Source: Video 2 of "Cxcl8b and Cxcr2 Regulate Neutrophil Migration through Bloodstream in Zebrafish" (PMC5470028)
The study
The authors injure the tails of anaesthetised zebrafish embryos at about 56–58 hours post fertilisation, either severely (caudal transection including a little muscle) or mildly (fin only), and test what the chemokines Cxcl8a and Cxcl8b and the receptor Cxcr2 do in neutrophil movement.

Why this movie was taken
It belongs to the severe-damage morpholino experiments. Embryos are Tg(BACmpx:GFP)i114 x Tg(fli1a:EGFP)y1, so neutrophils and blood vessels are both green. If it is Video 2, the embryo received Cxcl8b morpholino; Video 3 would be Cxcl8a morpholino and Video 1 the damaged control. Single panel, described as a zoom of the caudal hematopoietic tissue and its vasculature. The printed clock runs from 00:00:00 to 00:05:06 (about 5 min, 35 frames); the methods state 10.5 s intervals, but clock and frame count imply about 9 s. Time after injury and scale are not given. Tracking versions carry arrowheads.

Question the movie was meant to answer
Do neutrophils travel through the tail vessels during the recording, and how many?

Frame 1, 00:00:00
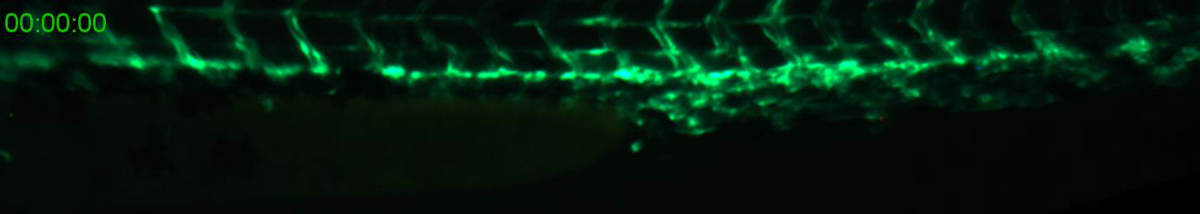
The tail's blood supply and its neutrophil reservoir are on view together. fli1a:EGFP marks the endothelium: the axial vessels run along the trunk, and segmentally spaced intersegmental vessels climb between the somites. Just behind the tapering yolk extension, the ventral vessels open into the honeycombed venous plexus of the caudal hematopoietic tissue (CHT). In embryos of this age the CHT houses maturing blood cells, including neutrophils, which mpx:GFP labels. The aorta carries blood tailward and the caudal vein returns it toward the heart.

After tail damage, neutrophils can leave the CHT by crawling through tissue or by entering the circulation. CXCL8 chemokines acting through Cxcr2 are thought to drive that release. If this is the Cxcl8b-morpholino embryo, the test is whether vessel traffic persists with that ligand reduced.

At the start, the vascular framework looks intact in this region, and the wound, presumably farther tailward, is out of view. The strongest signal lies along the axial vessels and CHT, where neutrophils probably add to the endothelial glow, but a shared reporter prevents a reliable count. One compact bright body just behind the yolk extension, and fainter patches beneath the anterior trunk vessels, could be neutrophils. One frame cannot show whether any cell is travelling; movement along a vessel must reveal that.

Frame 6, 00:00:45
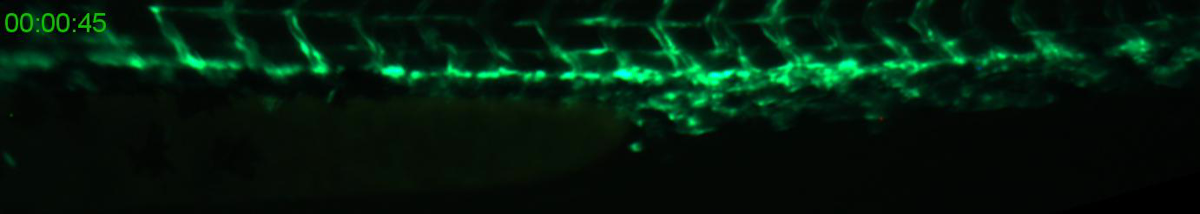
Over these 45 seconds several labelled cells crawl or change shape outside the axial vessels, while no cell is yet swept along them. One small, slender body over the anterior yolk, at the headward edge of the view, shifts step by step tailward and ventrally by less than its own length. Such slow, persistent displacement fits a leukocyte pulling itself over tissue by actin-driven protrusion rather than being carried by blood. Its identity as a neutrophil is likely but unproven. A second body, between the axial vessels and the yolk extension, starts compact and stretches to nearly twice its length, sending its ventral end toward the yolk. A third, broader body lies headward of it on the yolk margin and only widens a little.

Within the CHT most bright clusters keep their arrangement, and the compact cell behind the yolk extension stays put. By 00:00:36, however, a faint body has appeared at the ventral border of the tailward CHT, where the caudal vein would run, and it remains there. It could be a neutrophil lodged at the vein wall, although where it came from is not clear. Freely flowing cells could still cross between images about 9 seconds apart, and bright endothelium could hide others. The interval is too short to judge any morpholino effect.

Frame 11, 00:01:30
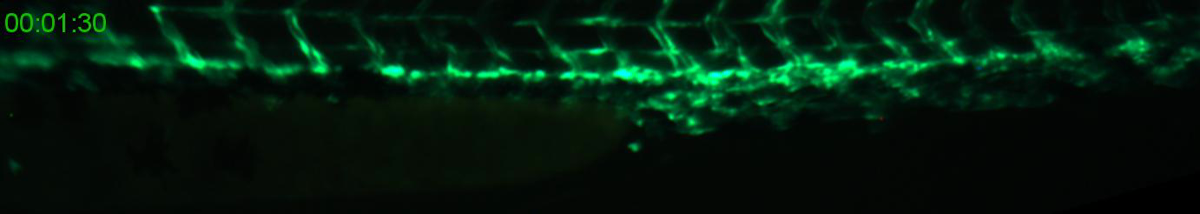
A labelled cell now travels headward along the axial vessels, so vessel traffic is present. It shows first at 00:01:03 above the rear half of the yolk extension and then lies farther headward in each image, covering about two intersegmental spacings by 00:01:30. Its alternation between a compact body and a smeared one suggests that it pauses and is then swept on. Headward travel is the direction of venous return, so it is probably a neutrophil in the posterior cardinal vein, although it is faint against the bright endothelium and its origin is hidden. The body at the ventral border of the tailward CHT shifts by about its own width but stays there, as if held at the vessel wall.

Outside the vessels, the cell over the anterior yolk keeps creeping tailward and ventrally, and its slender body becomes shorter and rounder. A leukocyte typically extends, then contracts its rear through actomyosin as it advances. The stretched cell above the yolk extension also shortens: its dorsal end disappears while its ventral end stays nearly in place, probably because it draws in its trailing end, although tilting or leaving the focal plane would look similar. The broader cell headward of it contracts and dims.

The compact cell behind the yolk extension shows no clear migration, and most CHT clusters hold their arrangement. Without a matched control, one traveller says nothing about chemokine knockdown.

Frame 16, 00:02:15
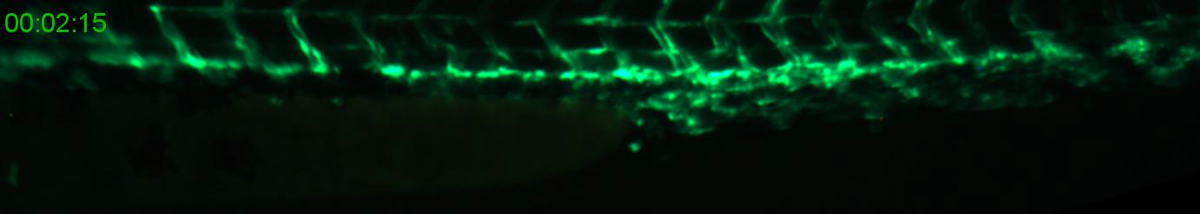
A cell that had been lodged at the ventral border of the tailward CHT lets go and is carried headward. It is still in place at 00:01:39, begins to move at 00:01:48, streaks along the lower edge of the plexus at 00:01:57 and reaches the headward CHT at 00:02:06. There it slows and turns dorsally by 00:02:15. It covers more than four intersegmental spacings in about 36 seconds, far faster than the crawling cells. The route fits the caudal vein, since by 48 hpf most circulating cells run in a loop of the dorsal aorta and the most ventral branch of the venous plexus [PMC10706262]. The cell is probably a neutrophil that loosened its hold on the wall and was taken by the flow. The earlier headward traveller continues past 00:01:39 and then fades from view.

The cell over the anterior yolk changes how it crawls. It stops advancing tailward and stretches along the dorsoventral axis to over one and a half times its length as its centre moves ventrally. This fits a cycle of extension and contraction, probably with new actin protrusion at the ventral end. The small cell above the yolk extension stays compact but edges tailward by rather more than half its length, and the cell headward of it also slides a little tailward.

The compact cell behind the yolk extension holds its position. The departing cell shows that labelled cells can leave this part of the CHT by the vein, although it may have been a passing cell that had stopped there.

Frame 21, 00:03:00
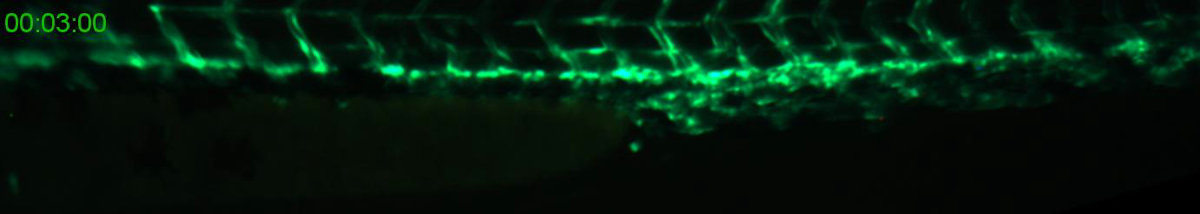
Traffic continues from the CHT into the vein above the yolk extension. The cell that had turned dorsally in the headward CHT is smeared along the vessel at 00:02:24, and a labelled body runs headward over the yolk extension at 00:02:42 and 00:02:51. These are probably the same cell, although it is not separable from the endothelium at 00:02:33. From then on another body sits at the vein just in front of the CHT and stays, so either two cells were present or the first stopped there and a different one ran on. Both readings mean that labelled cells are entering the venous return. At 00:02:51 a bright body also flashes dorsal to the axial vessels over the tailward CHT and fades by 00:03:00. It may have been carried tailward in the aorta, but its approach is too faint to settle this.

The cell over the anterior yolk keeps creeping ventrally, advancing by less than its own length and slowing toward the end. It stays slender and aligned with its direction of travel, which strengthens the idea that the earlier stretching set up a ventral leading edge. The small cell above the yolk extension is more active: it stretches, then gathers itself about one body length farther tailward and ventrally, a full cycle of extension and rear retraction. Its headward neighbour also moves tailward. These two paths point toward the wounded end, unlike that of the anterior cell.

The compact cell behind the yolk extension stays in place. The fixed CHT framework therefore hides a small flow of cells through it.

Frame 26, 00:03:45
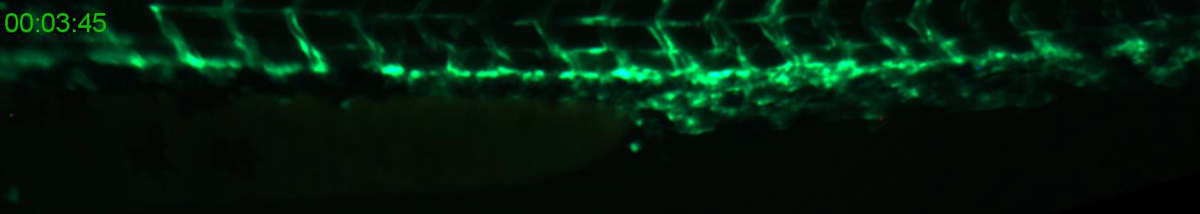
Two more labelled cells leave their holding places in the veins. One, paused at the vein just in front of the CHT, stays until 00:03:27, then slides headward at 00:03:36 and has gone about half an intersegmental spacing by 00:03:45. The other has been creeping slowly headward near the upper side of the tailward CHT and begins to move faster at 00:03:45. A pause or creep followed by departure fits neutrophils that hold the vessel wall and then yield to flow. Adhesion is a guess, since nothing here labels it.

The cell over the anterior yolk makes its largest advance, moving ventrally by almost its own length with almost no tailward movement. It is slender for about the first half-minute, then shortens into a compact body as its centre keeps going. This second rounding, after the earlier contraction and re-elongation, strengthens the picture of repeated extension and rear retraction, probably alternating actin protrusion with actomyosin contraction. Tilting or partial loss of focus could exaggerate the shortening. Its path follows the yolk surface and not the direction of the wound, so it looks more like local patrolling than recruitment.

The cell above the yolk extension edges slightly tailward and looks fuller and brighter, perhaps as more of it comes into focus, while its dim headward neighbour also slips tailward. The compact cell behind the yolk extension stays put, and most of the CHT framework is unchanged.

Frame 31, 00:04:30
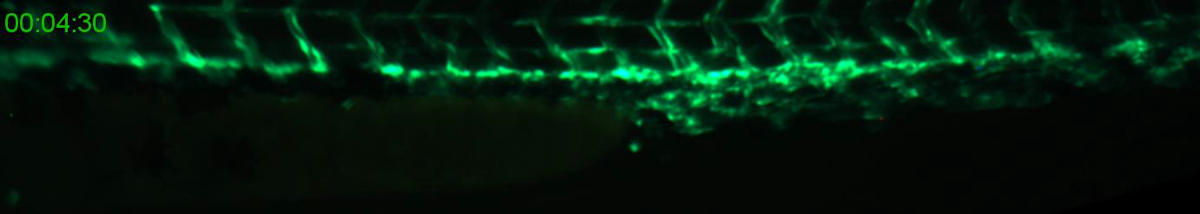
Both newly mobile cells are carried headward, one of them far. The cell that had paused in front of the CHT runs along the vein above the yolk extension in every image from 00:03:54 to 00:04:30, covering about five intersegmental spacings and speeding up as it goes, as expected once a cell gives up contact with the wall. The cell from the tailward CHT travels about two spacings headward and ventrally through the plexus by 00:04:03, then stops near the ventral border of the CHT and stays there until 00:04:30. The plexus therefore passes some labelled cells and holds others for a time. They are probably neutrophils, but the shared reporter cannot prove it.

The cell over the anterior yolk nearly pauses. It shifts ventrally by only a fraction of its length, with no clear tailward progress, and its body remains dim. A crawling leukocyte can slow like this when its protrusions do not gain enough traction, although movement in depth would also hide progress.

The cell above the yolk extension edges only slightly tailward, its headward neighbour is faint, and the compact cell behind the extension holds its position. Vessel traffic is plain after four and a half minutes, but without a matched control it cannot be compared with an embryo that has normal Cxcl8b.

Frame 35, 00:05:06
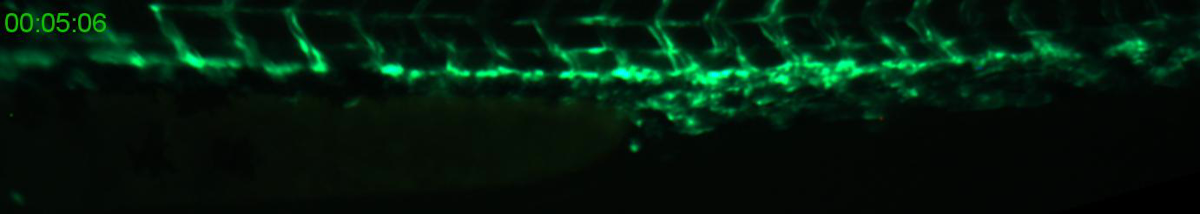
The cell that had stopped near the ventral border of the CHT leaves it. It stays until 00:04:39, is smeared headward at 00:04:48 and is then gone from its resting place, so the hold lasted a little over half a minute. This fits brief arrest in the caudal vein followed by release into the venous return, although its later path cannot be followed.

The cell over the anterior yolk stays nearly in place but changes its orientation. Its compact body becomes slanted, with its tailward end lying more ventrally, while it brightens and its centre shifts slightly tailward. A crawling leukocyte often does this when a new actin-rich protrusion takes over as the leading edge, so the cell may be about to turn. Tilting back into focus could contribute, and one small reorientation is not evidence that it senses the wound. The cell above the yolk extension stretches along the body axis and advances tailward by about half its length, and its dim headward neighbour does much the same. Both continue to move toward the wounded end of the fish.

The compact cell behind the yolk extension holds its position, and the vascular framework keeps its shape to the end. Labelled cells have left or passed through the CHT by its veins during these five minutes, so the reservoir is not sealed. Without the matched control, neither the number nor the stop-and-go manner can be assigned to Cxcl8b loss.

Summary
The embryo's axial vessels link the trunk to the venous plexus of the CHT, where neutrophils can stay or be mobilised. fli1a:EGFP outlines endothelium and mpx:GFP marks neutrophils, but both give the same signal. The vascular framework stays stable from 00:00:00 to 00:05:06, yet labelled cells move through it headward, the direction of venous return. One passes along the vein above the yolk extension from 00:01:03. A second, lodged at the ventral border of the CHT, lets go at 00:01:48, and a labelled body runs on over the yolk extension until about 00:02:51. A cell paused in front of the CHT leaves at 00:03:36, and another from the tailward CHT moves at 00:03:45, stops for about half a minute and leaves at 00:04:48. Slow crawling goes on outside the vessels. A probable leukocyte over the anterior yolk creeps tailward and ventrally until about 00:01:30, then almost entirely ventrally, nearly pauses after 00:03:45 and finally reorients. Two smaller cells on the upper margin of the yolk extension creep tailward. The compact cell behind the extension holds its position.

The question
Yes. Cells, probably neutrophils, travel through the tail vessels during the recording, and at least four can be told apart. Two are followed through the CHT (00:01:39–00:02:15 and 00:03:45–00:04:48); these two are also the ones marked in the study's arrowhead version of this recording. The others are fainter runs along the vein above the yolk extension (00:01:03–00:01:39 and 00:03:36–00:04:30). The body seen there at 00:02:42 and 00:02:51 is either the first CHT cell or a different one, and neither reading lowers the total. All go headward, away from the wound, so a cell using this route would have to return by way of the heart and aorta. A possible transit in the aorta at 00:02:51 is uncertain. The count is a minimum, since free flow can cross between images about 9 seconds apart and endothelium masks cells. Treatment is also uncertain: a second recording in the study shows this same embryo, so the two cannot represent different treatments. The number therefore cannot be assigned to Cxcl8b loss.

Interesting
1. Travelling cells stop and start. One holds near the CHT's ventral border for over half a minute before moving on, and another pauses in front of the CHT and then accelerates. Wall adhesion is a likely cause but is only a guess, and narrow plexus channels could also delay a cell. Faster imaging with separately coloured endothelium and neutrophils, with or without selectin or integrin blockade, would test this.

2. The two cells on the yolk margin each travel roughly two body lengths tailward in five minutes, while the anterior yolk cell travels about three, mostly ventrally. The tailward paths could be recruitment through tissue or chance. Their motion is clear, but their identity is not, since a macrophage could also be labelled. An mpx reporter in a separate channel from a macrophage reporter, compared in cut and uncut siblings, would test this.

3. The compact cell behind the yolk extension stays put here, but in the second recording of this embryo, probably taken later, it extends into a slender body. It is therefore more likely a resting motile cell than fixed debris. Whether it is a retained neutrophil is a guess; separate reporters and local Cxcl8 delivery with or without Cxcr2 blockade would test its identity and responsiveness.

